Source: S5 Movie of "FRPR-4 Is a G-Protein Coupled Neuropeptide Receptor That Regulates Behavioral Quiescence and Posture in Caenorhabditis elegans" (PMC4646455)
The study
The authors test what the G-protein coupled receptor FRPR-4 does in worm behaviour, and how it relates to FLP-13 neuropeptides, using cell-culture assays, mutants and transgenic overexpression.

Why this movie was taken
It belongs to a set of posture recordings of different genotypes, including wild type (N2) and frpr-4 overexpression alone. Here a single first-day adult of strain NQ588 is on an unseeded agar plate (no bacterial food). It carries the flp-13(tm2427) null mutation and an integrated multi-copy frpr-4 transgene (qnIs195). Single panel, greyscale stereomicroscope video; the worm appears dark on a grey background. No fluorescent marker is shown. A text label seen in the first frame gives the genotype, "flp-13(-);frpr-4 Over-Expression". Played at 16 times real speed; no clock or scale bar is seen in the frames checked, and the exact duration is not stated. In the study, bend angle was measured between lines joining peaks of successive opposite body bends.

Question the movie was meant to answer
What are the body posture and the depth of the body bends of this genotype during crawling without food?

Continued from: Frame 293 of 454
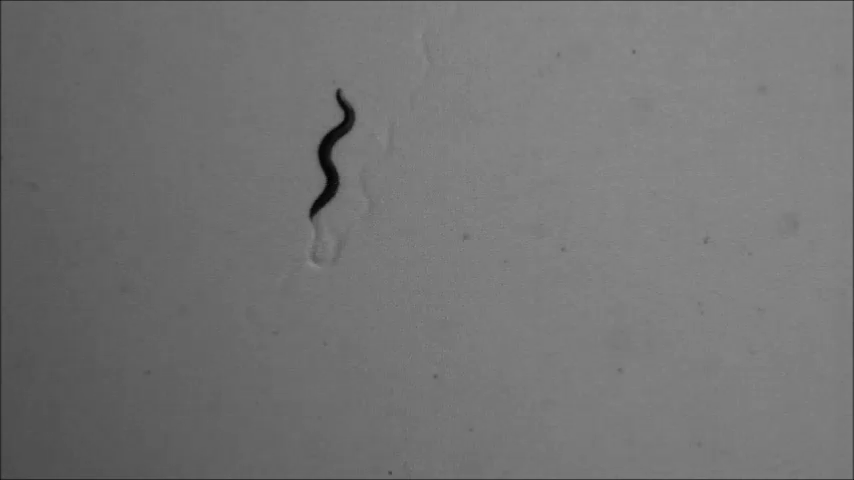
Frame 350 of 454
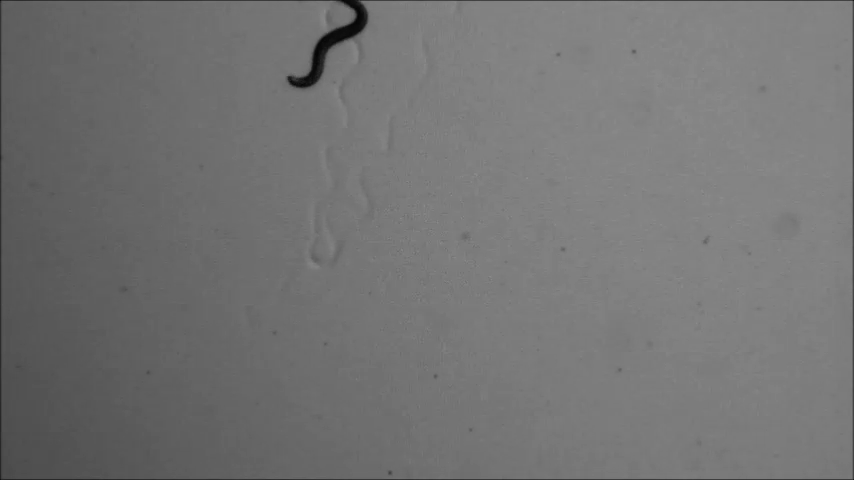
The worm's motor circuit drives forward crawling for about one body length, then makes a short reversal and a second omega turn that redirects it roughly backward. While it crawls, the trunk carries even, moderate bends along a sinuous groove. The tail then stops and backs up along its own groove by roughly one-fifth of body length, with its tip hooking, on a stationary plate. The head is out of view at first, but A-type motor neurons have probably briefly taken over.

The head reappears already hooked to one side and slides back beside the trunk while the tail moves forward again. The body closes into a ring, probably because muscle on one side stays contracted while the opposing side is held relaxed. The front then leads out across its old track with a new head hook, while part of the rear remains out of view.

The coil thus opens again, at least in front, and the head resumes bending. This is the second reversal-to-turn sequence, a pattern wild-type worms also use off food, though an effect of excess FRPR-4 on turning cannot be excluded. The deep bend still in the trunk is part of this turn, not a measure of crawling posture.

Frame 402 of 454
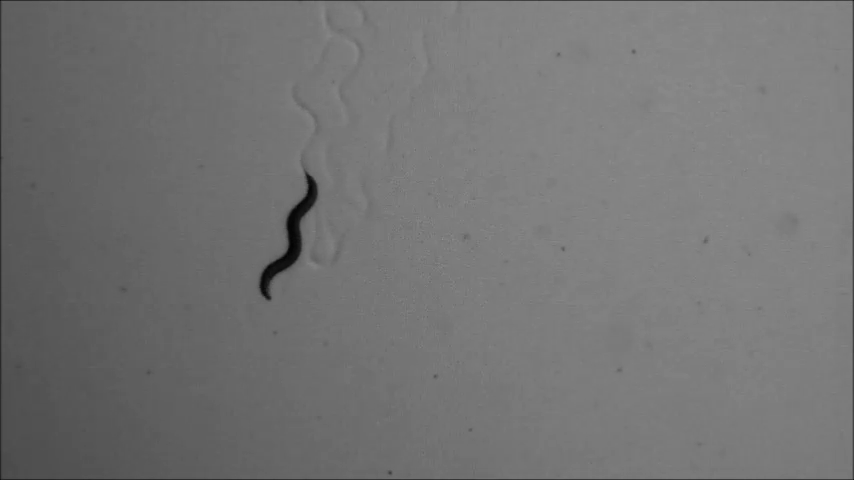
The worm's motor circuit returns fully to forward crawling after the second omega turn. The tail, previously out of view, now follows the body clear of the looped groove, so the one-sided contraction has ended along the whole animal. On a stationary plate the animal advances by nearly one and a half body lengths beside its older tracks.

The earlier hook is released as the head swings to the opposite side, making one bend of about a right angle. That bend stays nearly fixed on the agar, opens to an obtuse angle as the trunk slides through it, and reaches the tail. An even wave of moderate bends follows, probably the most useful posture here for measuring bend angle. After the head flexes sharply aside and the path veers, progress fades and the tail comes to a standstill over the last few frames while the head tip still swings from side to side. The forward drive is probably weakening, although no clear backing is yet visible. This second clean recovery strengthens the view that excess FRPR-4 without FLP-13 does not sustain deep flexion between turns, though measured comparisons are still needed.

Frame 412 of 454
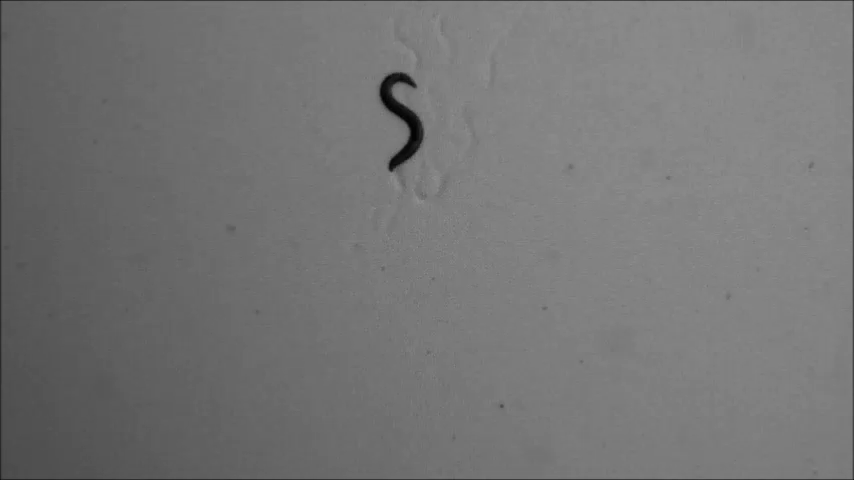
The worm's motor circuit switches from the stalled forward crawl into another clear reversal. Measured against the looped groove, since the plate is also moved, the head retreats by about half a body length and leaves its recent track empty ahead of it. A-type motor neurons are probably driving again, with command neurons such as AVA engaged, as in other wild-type reversals. Forward progress had already stopped before the plate moved, so handling alone probably did not start this, though the disturbance may have added to it.

The rear is out of view for much of the retreat. When it returns, the tail leads with a deep hook, and one strong trunk bend stays almost fixed on the agar as the body backs through it. The animal is thus an exaggerated S, clearly deeper than its preceding forward wave. Stronger or longer one-sided contraction probably underlies this. It could belong to the reversal or a coming turn, and an FRPR-4 effect cannot be excluded. This posture should not be pooled with forward bend angles.

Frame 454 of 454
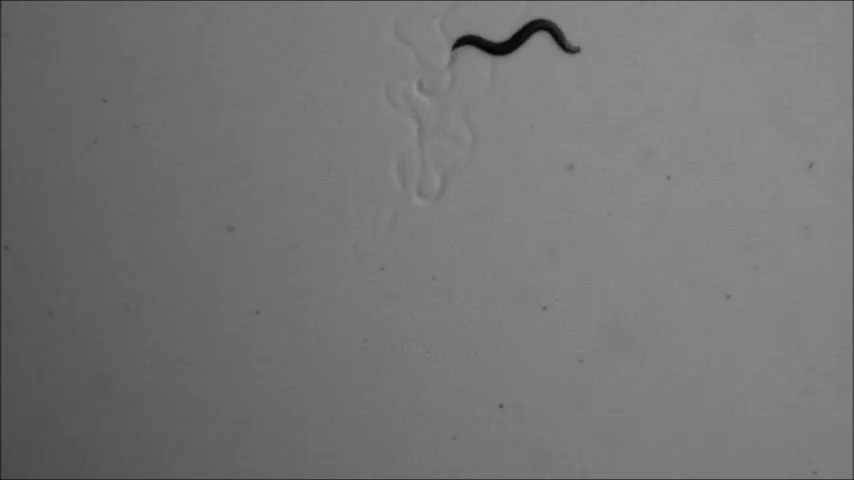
The worm's motor circuit completes the reversal and turns it into a third omega turn, then resumes forward crawling. The animal keeps backing, by about nine-tenths of its length on a stationary plate, while deep, rounded bends persist, so A-type motor neurons are probably still driving. The head then curls tightly until it meets the trunk and closes a loop, slides past the rear, and leads away on a sharply changed heading. The tail follows last, leaving a fresh looped groove.

This suggests that the exaggerated S of the last note belonged to a reversal-to-turn sequence, which wild-type worms also use when searching without food. The wild-type companion recording contains such a sequence too, with bends deeper than in its crawling just before. An FRPR-4 effect on reversal depth or turn frequency remains possible.

By the end, an even wave of moderate bends spans the body, with only a small head hook. In this animal, excess FRPR-4 without FLP-13 produces no sustained deep bending during forward crawling; showing equivalence to wild type still requires measured angles across animals.

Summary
The worm crawls by alternately contracting dorsal and ventral body-wall muscle. Its head starts each bend, and motor neurons, probably B-type, pass it tailward against the agar. No clock is shown, so times are frame numbers.

From frame 1 to about 236 the worm crawls forward, usually by about 3% of its length per frame and with little slip: bends stay nearly fixed on the agar as the body slides through them. Head hooks reach about a right angle (frame 69) but usually open as they pass back (frame 76). Crawling continues through the plate movement at frames 143–146; the short body at frame 143 is a distortion from that movement.

Between frames 237 and 282 the worm reverses by about three-quarters of its length, coils in an omega turn and leaves nearly opposite to its former heading. A shorter reversal (frames 319–325) leads into a second omega turn by frame 340. Crawling stalls near frame 400, and a long reversal with deep bends leads to a third turn. Each coil unwinds, and by frame 454 an even forward wave has returned. Excess FRPR-4 without FLP-13 therefore leaves wave propagation, side switching and recovery from deep flexion working.

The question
During forward crawling off food, this animal holds a sinusoid of moderate bends, seen most evenly around frames 100, 203, 384–394 and 454. Measured as the angle between lines joining successive opposite bend peaks, its median forward bend angle is about 139° (middle half 129–150°). Deep flexion is mostly confined to head hooks, reversals and three omega turns, which should not be pooled with crawling bends.

Measured the same way, the single wild-type companion animal gives about 131° (123–140°), and the animal overexpressing frpr-4 with flp-13 intact gives about 125° (103–154°, all frames without self-contact, turns and reversals not otherwise removed). Peak trunk curvature separates them better: about 7.9 radians per body length here during forward crawling, 7.8 in wild type and 10.4 with frpr-4 overexpression alone. So this worm bends no more deeply than the wild-type one and less than the overexpressing one. That fits a requirement for FLP-13 in the deep-bend posture, but one animal per genotype cannot establish it.

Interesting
First, all three omega turns come after frame 236. Wild-type worms turn less often the longer they are off food (PMC5030097), so late clustering could reflect altered search, chance, or disturbance by plate movement. The wild-type companion also makes a reversal and omega turn late in its recording, so lateness alone does not mark this genotype. Confidence is high in the timing but low in any genotype effect. Many animals of each genotype, including flp-13 alone, could be tracked on a still stage with time off food recorded.

Second, trunk bends are deeper in two of the reversals (peak curvature about 9.6 and 10.4 radians per body length) than in forward crawling (7.9). The wild-type reversal also deepens relative to the crawl just before it, so this may be ordinary preparation for a turn, though FRPR-4 might act on the backward circuit independently of FLP-13. Confidence is high in the difference and low in any role for FRPR-4. Bend angles could be scored separately by direction, with and without the transgene.

Third, head hooks lose a variable amount of depth behind the neck (compare frames 69–76 with 178–203). Head steering may be partly uncoupled from the body wave. Confidence is moderate. Curvature maps combined with calcium imaging of neck and trunk muscle could test this.

